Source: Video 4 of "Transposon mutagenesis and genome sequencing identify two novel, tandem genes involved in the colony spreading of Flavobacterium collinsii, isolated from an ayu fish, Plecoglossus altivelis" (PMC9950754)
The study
The authors work with Flavobacterium collinsii strain GiFuPREF103, a gliding bacterium isolated from the gills of a diseased ayu fish. They compare the wild type with transposon-insertion mutants, looking at gliding of single cells on glass, colony growth on agar, cell-surface properties and biofilms.

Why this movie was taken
It is the wild-type reference for a set of three colony-edge movies; the other two show mutants. Cells were spotted on MCP agar, and the plate was inverted and viewed from underneath by phase contrast with a 20× objective. There is one panel and no fluorescent marker; the brownish tint is not a label. The printed clock runs from 0:00:00 to 0:30:00 (30 min). The paper gives one image every 30 s, but 121 frames over 30 min suggests about 15 s per frame, so the interval is uncertain. Scale bar 100 µm.

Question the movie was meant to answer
How do bacteria at the margin of a wild-type colony behave on agar over time, and how does the shape of the margin change, if at all?

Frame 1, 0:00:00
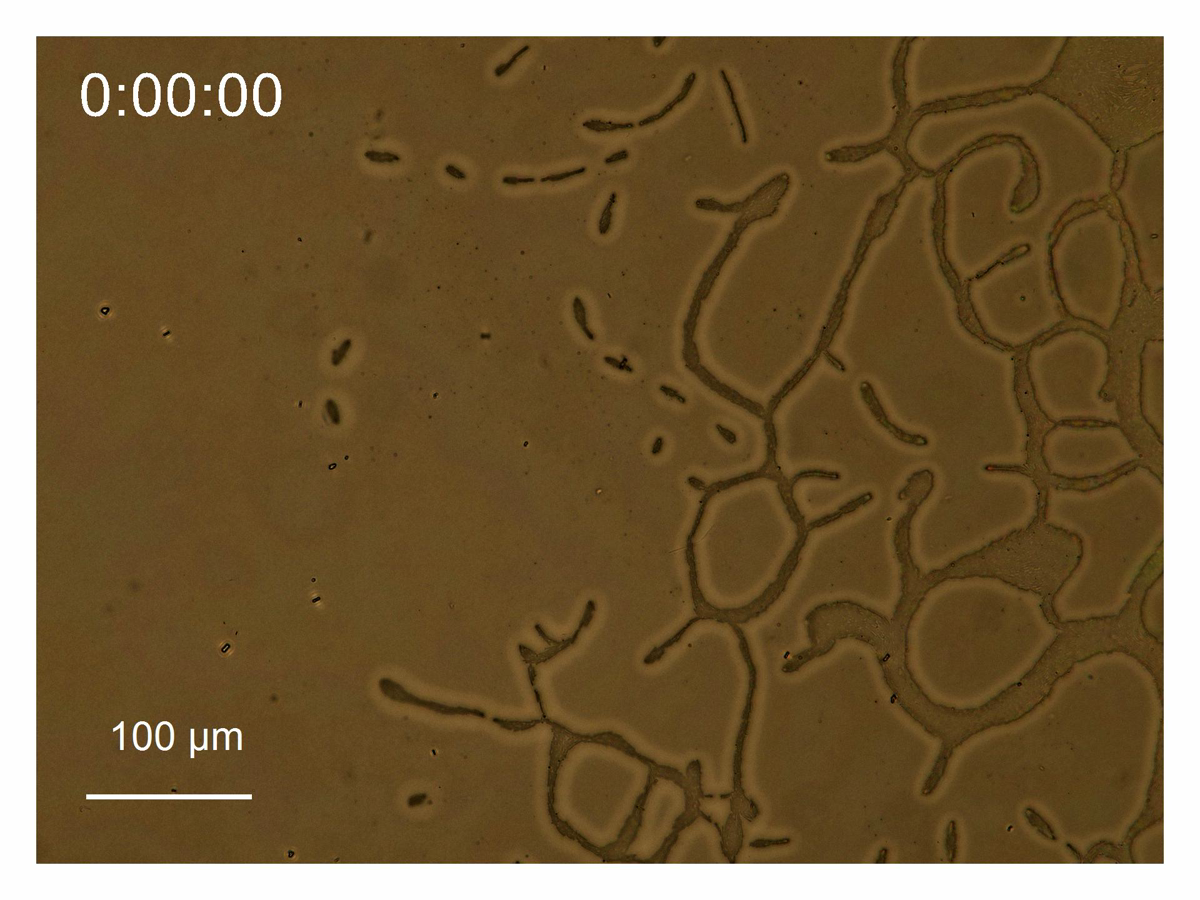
The margin of a wild-type Flavobacterium collinsii colony has already broken up into an open network of cell bands with small detached groups ahead of it, an arrangement suggesting that cells spread together rather than as a solid front. These rods lack flagella. In well-studied relatives such as F. johnsoniae, motors driven by the proton motive force carry adhesins such as SprB along the cell surface, and when an adhesin grips the substrate the cell glides. The type IX secretion system exports these adhesins. On moist agar, cells in contact probably align and travel as groups held in a shared thin film of liquid.

Toward the colony interior, cells form broad sheets and thick trunks. Outward, they form strands roughly 10 µm wide that join into closed loops around bare agar and end in free, sometimes swollen or hooked tips. Beyond these, compact groups about 15–25 µm long, each probably many cells, lie up to about 200 µm ahead of the main network. Some line up end to end, as if a strand had fragmented or groups had followed one path.

One still cannot show direction or speed. The movie tests whether the tips advance, the loops remodel and the groups detach or rejoin, setting the reference for the mutants.

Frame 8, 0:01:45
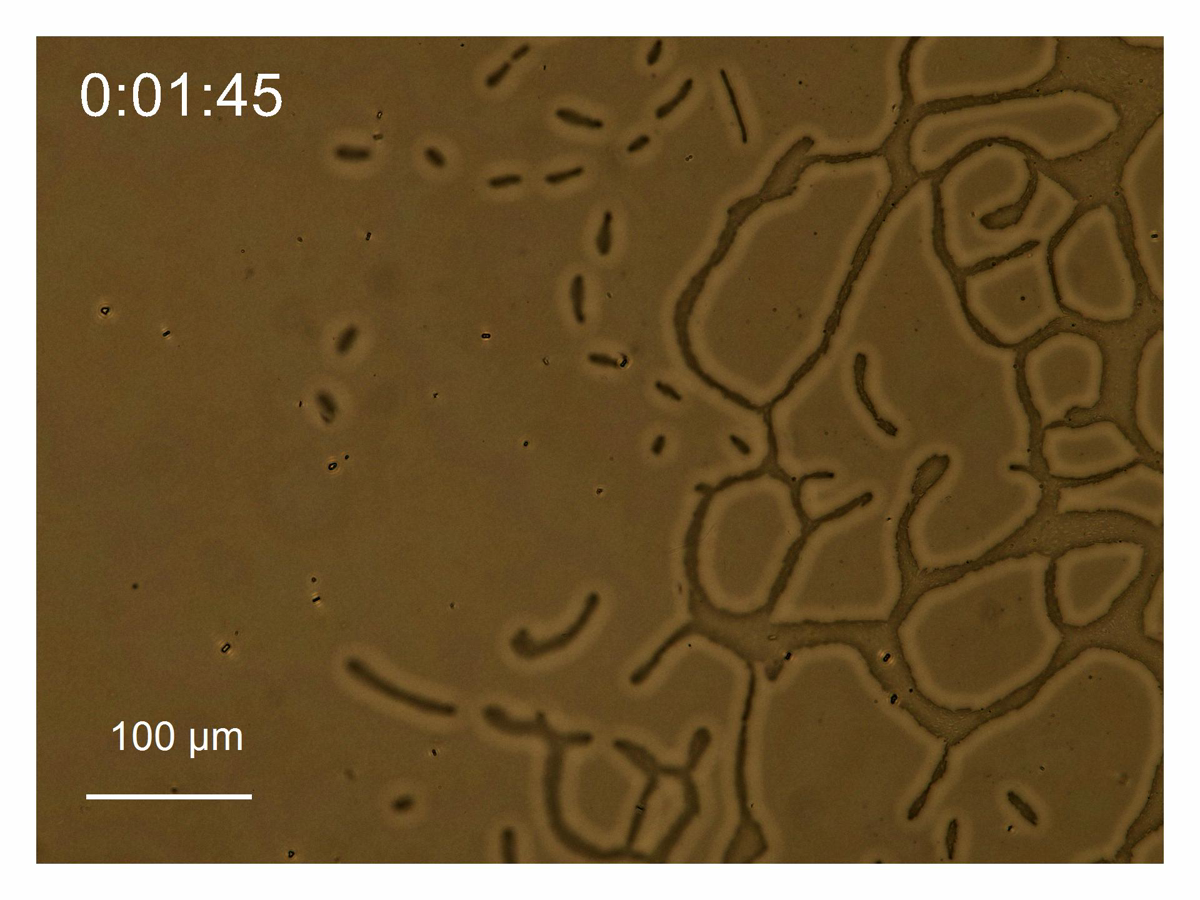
The network is remodelling within seconds to minutes, far too fast for growth, so collective gliding most likely redistributes the cells. Loops close when strands meet and fuse. The broad hooked arm crosses about 35–40 µm of bare agar and joins the neighbouring loop by 1:00, while two free tips farther along the margin meet and enclose a large patch of agar. An interior lobe also pushes into the adjacent trunk.

Strands break too. One leading strand, already thin at its neck, separates from its base and moves about 25 µm outward (roughly 14 µm/min), and a nearby branch also loses its link. This supports fragmentation as one source of the detached groups. Many of those keep shifting, some outward by 10–20 µm and one toward the network.

Other side branches shorten or merge back into strands, so not every tip advances. Cells probably stay together through adhesion and the capillary pull of a shared liquid film, breaking where few cells bridge a gap.

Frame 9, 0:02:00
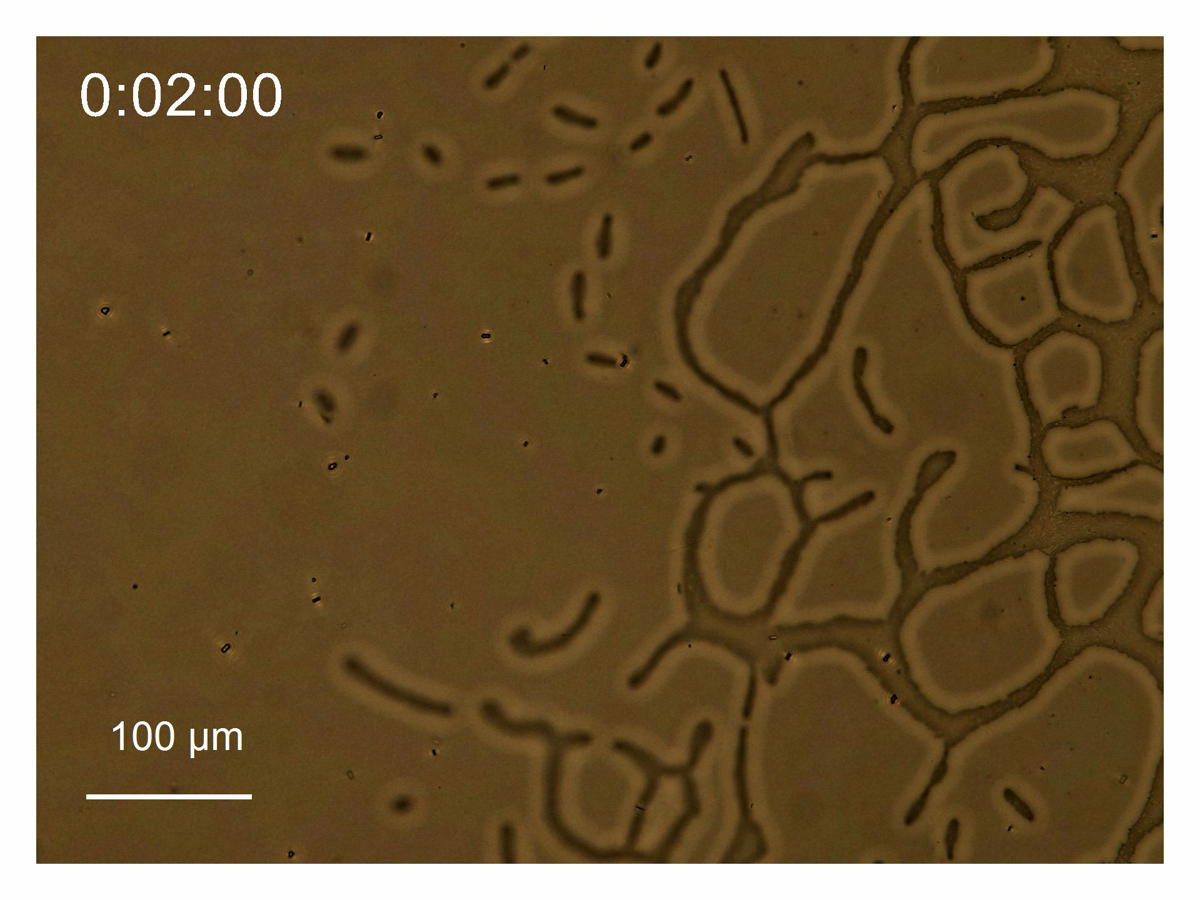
The network keeps rearranging, and the clearest event in these 15 s is a break: the long, narrow strand running outward from the node at the leading margin parts near its middle, leaving two facing ends a few micrometres apart. It fails along a thin stretch without visible side branches, which supports the idea that strands snap where few cells bridge the gap. Probably cells on either side glide apart, or the shared liquid film pulls back, faster than neighbours can refill the thin stretch.

Elsewhere the cells move only slightly. The swollen arm and one branch tip extend by about 3–5 µm, the curled arm inside a loop shifts by a similar amount, and a short stub retracts toward its trunk. Of the detached groups, the leading strand edges outward by a few micrometres, while most others barely move. Activity is therefore local and uneven, with no general advance of the margin in this short interval.

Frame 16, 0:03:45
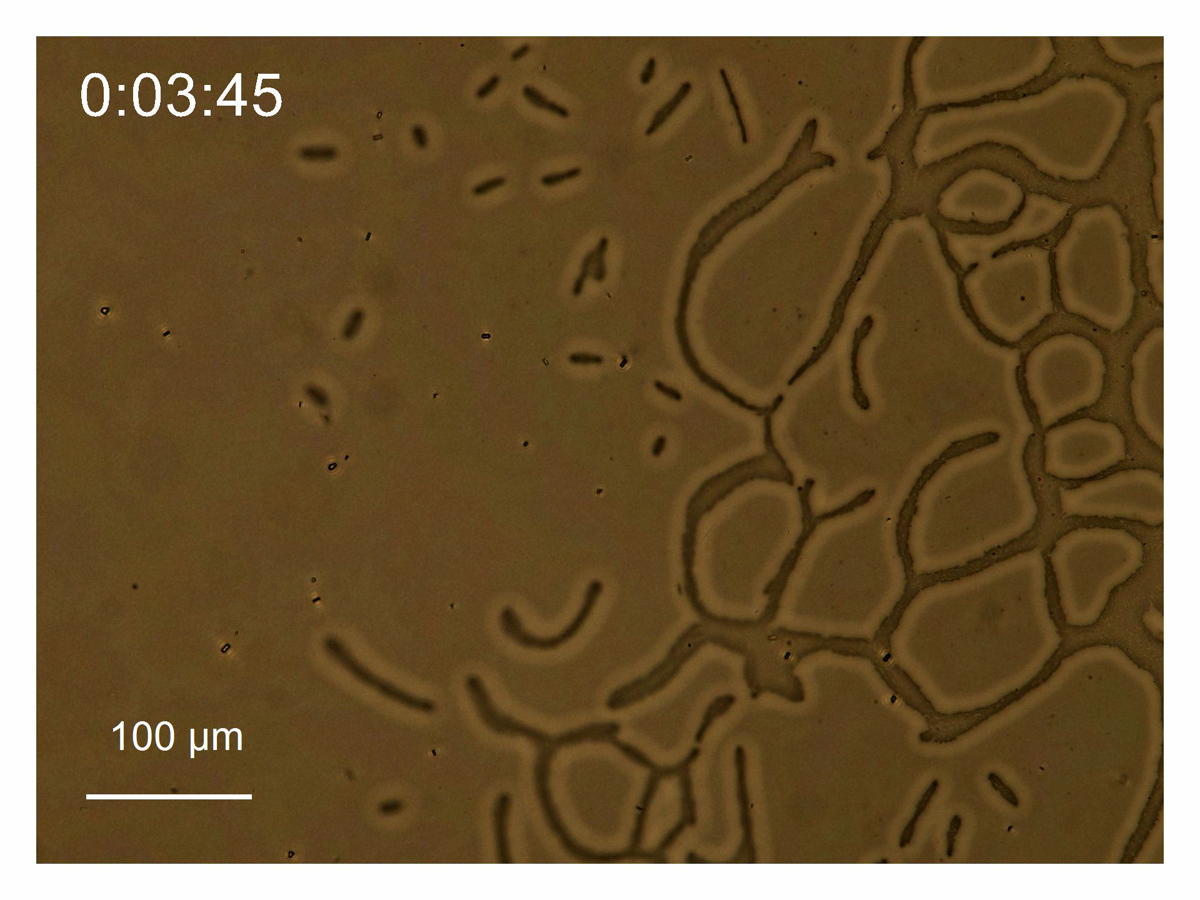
Cells are still being redistributed by collective gliding, and the arm that joined the leading ring now appears to feed it. A thickening about 16 µm wide, twice the usual strand width, slides up the ring's outer wall and onto its upper wall, a path of roughly 60 µm, so a packed group probably moves along the strand as a unit.

Thin links fail meanwhile. The large outermost loop opens at two narrow points: its upper link parts by 3:00 and leaves a gap of roughly 20 µm, then its inner strand pinches off at the lower junction. The upper node broadens, so cells probably drain from thin strands into thicker ones.

The swollen arm advances about 28 µm (near 16 µm/min) and slims at its head, as if its cell reserve is feeding the extension. The curled arm closes into a ring, while the cross-strand beside it breaks.

Detachment runs both ways. A branch lower on the margin separates and moves outward, whereas a small group beside the network is absorbed and two outlying groups come together. The leading strand glides about 17 µm along its path.

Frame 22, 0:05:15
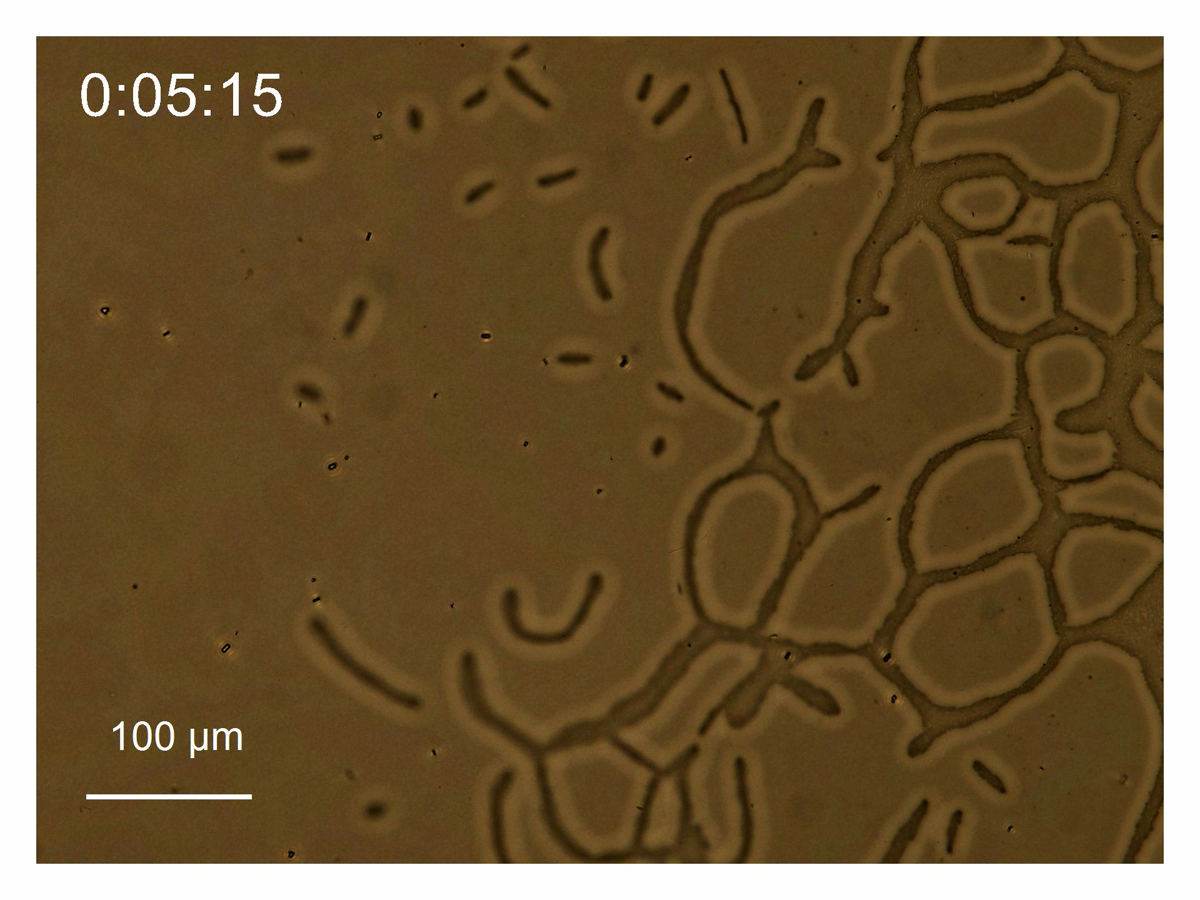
Joining outweighs breaking in this interval, and cells visibly shift along the strands. In the leading ring, the thickening slides from the upper wall onto the inner wall, about 45 µm in 90 s (roughly 30 µm/min), and the wall behind it thins. A dark speck embedded in it travels along at about 30 µm/min, so material is carried along rather than the outline merely changing. A packed group of cells has probably glided along the strand as a unit. Flow within the shared liquid film could help, but growth cannot act this fast.

The outer arm below the ring touches the neighbouring loop by about 4:00 and soon becomes a thick bridge, while the formerly swollen arm, now slim, reaches its trunk by about 4:30 and encloses more agar. The node below the ring splits its bulge into two fingers, one capturing a detached branch by 4:30. The retracting inner strand absorbs another group and thickens into a club, so fragmentation is reversible.

Breakage continues in the interior, where a partition opens and two loops merge. Farther out, the touching pair becomes one curved raft and a few groups move outward by 10–16 µm.

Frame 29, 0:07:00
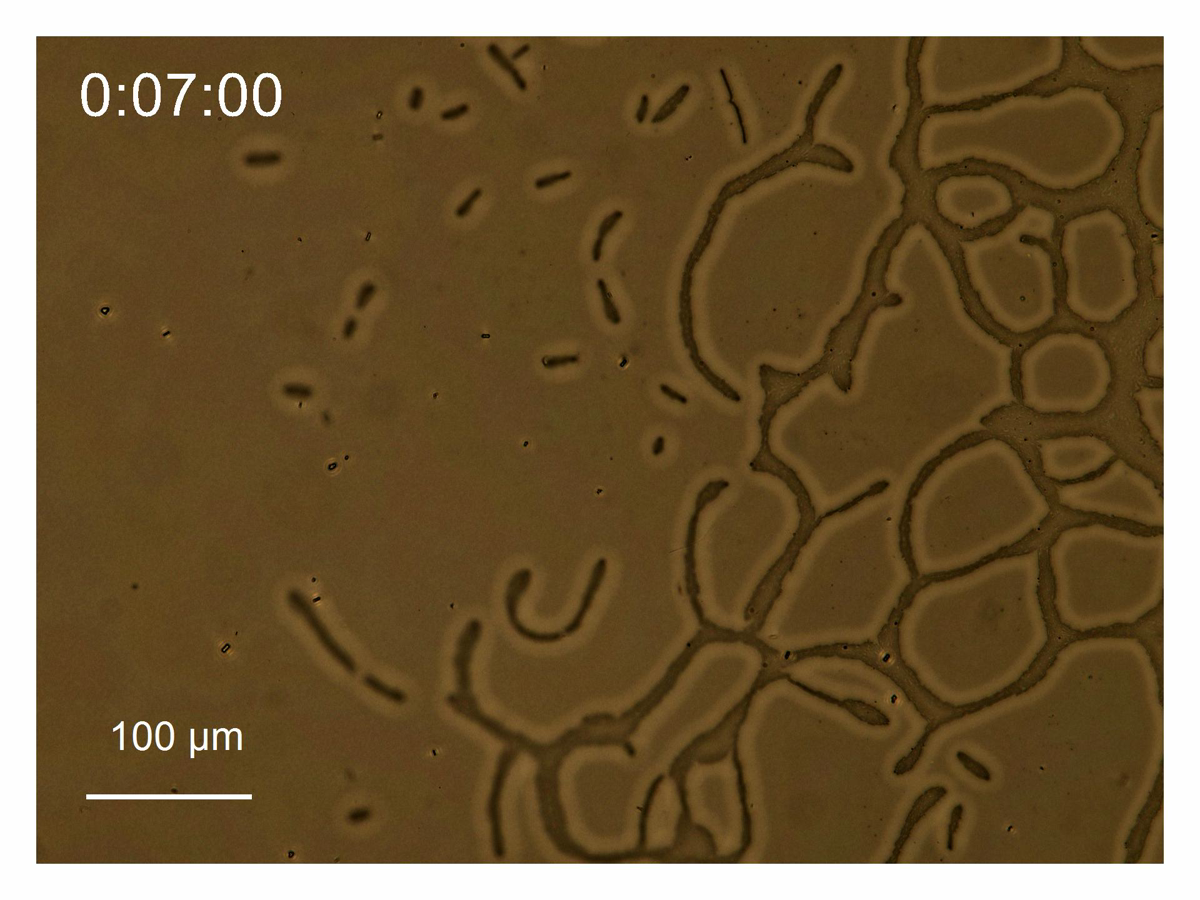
Cells keep moving as packed groups, and where a group leaves, the strand behind it thins and may break. In the leading ring, the thickening noted earlier continues down the inner wall. The upper wall thins and parts between 6:00 and 6:30, opening the ring. This order supports depletion by departing cells as one cause of breakage, though tension in the liquid film could contribute.

Some of the same cells probably feed the node above, whose stub lengthens as its contact with the long outer strand separates. By 6:45 the stub has fused with the club reaching down from the trunk, so the network swaps one link for another. Below, one finger extends about 30 µm (near 18 µm/min), keeping a swollen head on a thinning stalk, while its neighbour joins the strands beneath it. An interior lobe also seals off a rounded loop.

Detached groups divide too: the curved raft, a smaller group and the long leading strand each split in two, so the raft's earlier fusion was temporary.

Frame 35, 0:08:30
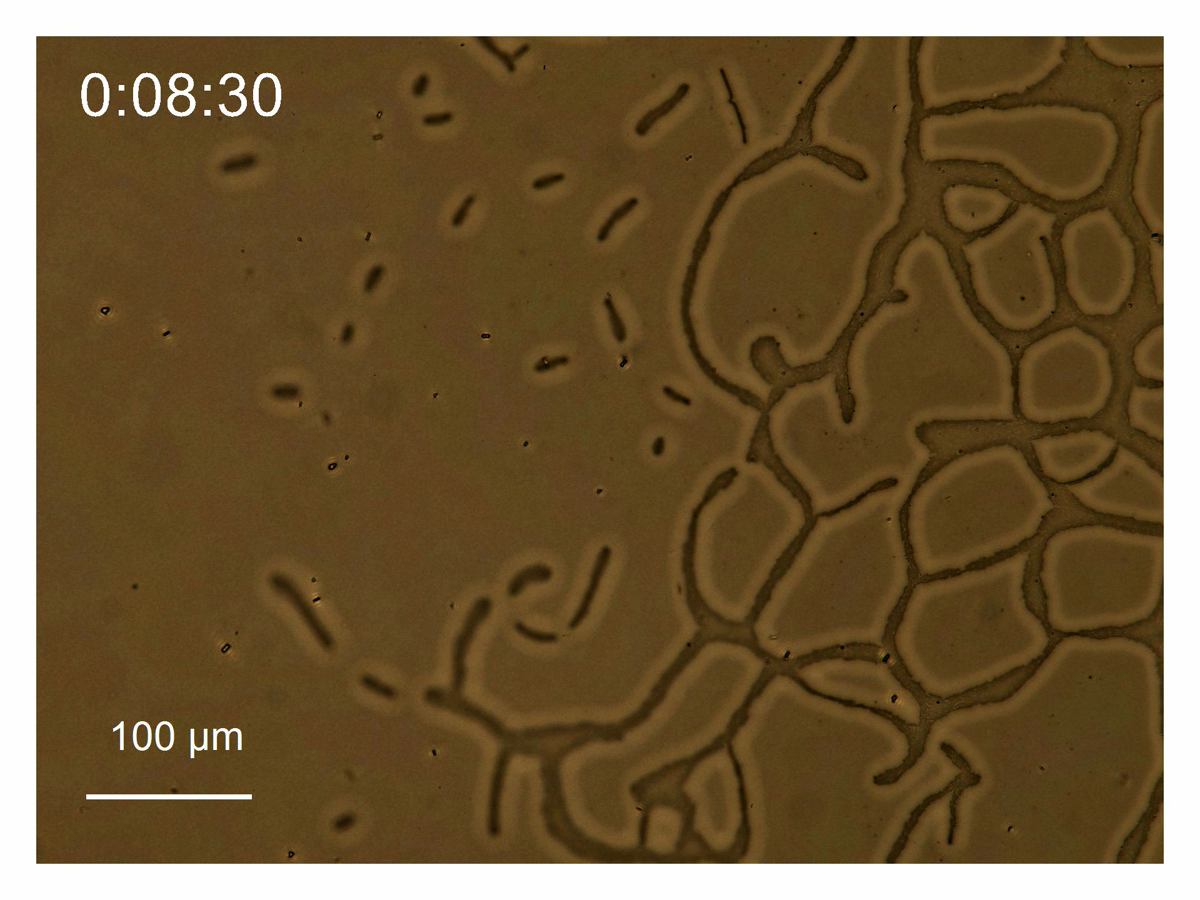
Cells are now advancing on a broad front as well as in thin strands. An interior lobe pushes steadily about 40 µm over bare agar toward the margin (near 27 µm/min) and keeps a wide, blunt head while it stays joined to the thick trunks behind. Probably many aligned cells glide out together, fed by that reserve, although pressure or flow in the shared film could contribute.

Links are also being repaired. The finger with the swollen head slims as it reaches the trunk ahead and closes a new loop by 8:15, and the long outer strand regains contact with the node it had left. Cells packed at the foot of a neighbouring strand pass into the junction, which thickens while the strand narrows.

Thin detached structures still break: the hooked strand near the margin splits into three pieces. Elsewhere two outlying groups merge, another joins the strand tips beside it, and the leading strand moves about 14 µm outward. Fragmentation and capture therefore continue side by side.

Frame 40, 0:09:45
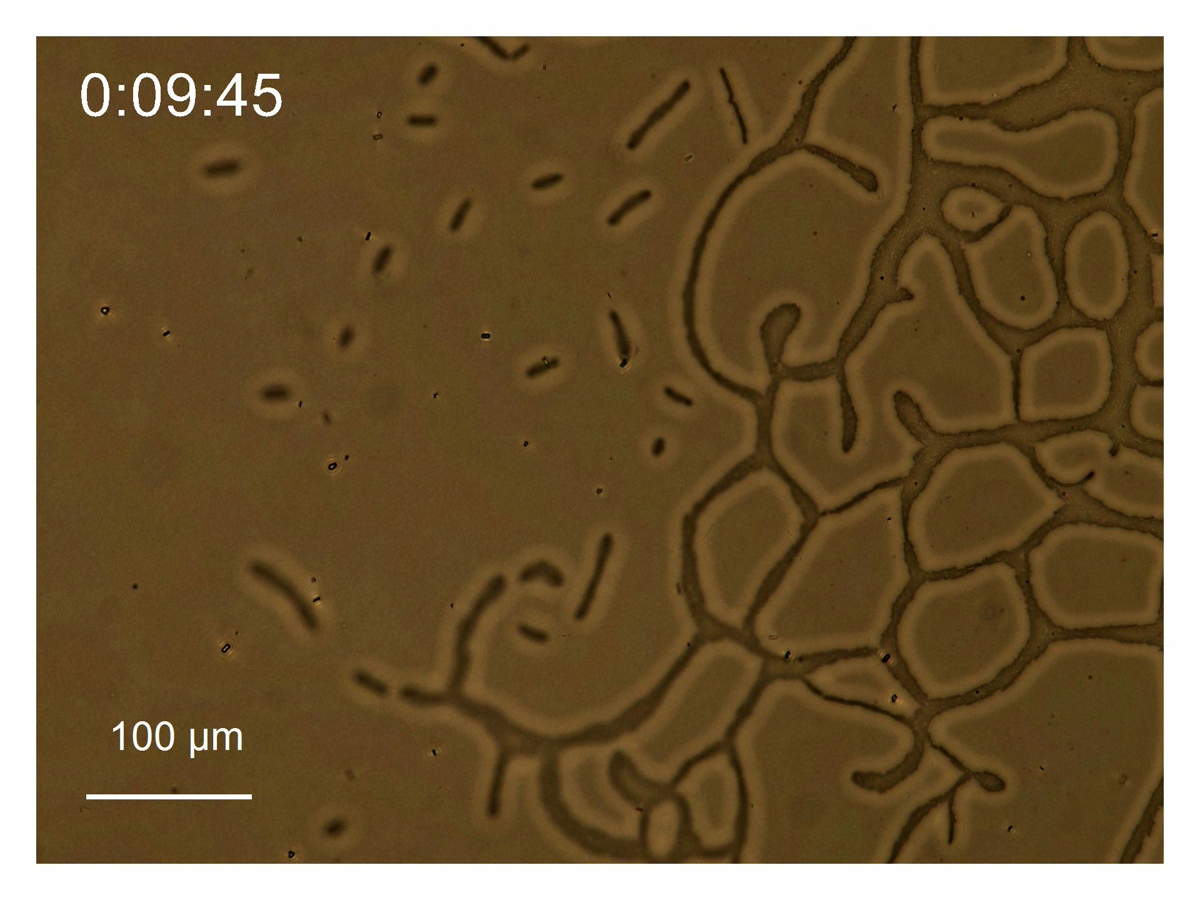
Joining outpaces breaking here, and cells packed in blunt ends move out as fingers. The free strand of the leading ring fuses with the node above by 9:00, closing the ring that had opened near 6:30. A thin side branch then reaches the trunk facing it by about 9:30, and the detached branch low on the margin rejoins the network. Broken links are thus restored within minutes, without time for growth.

The interior lobe does not keep its broad front: it narrows and turns into a finger about 20 µm long, pointing along a new direction, while its base draws back toward the trunk. Probably a subset of aligned cells leads while the rest drain into neighbouring strands. The round stub beside the large outer loop likewise lengthens about 20 µm into a stalked club, and a nearby branch extends by a similar amount.

Farther inside, a thin partition breaks and two loops merge. The leading detached strand moves another 14 µm or so outward.

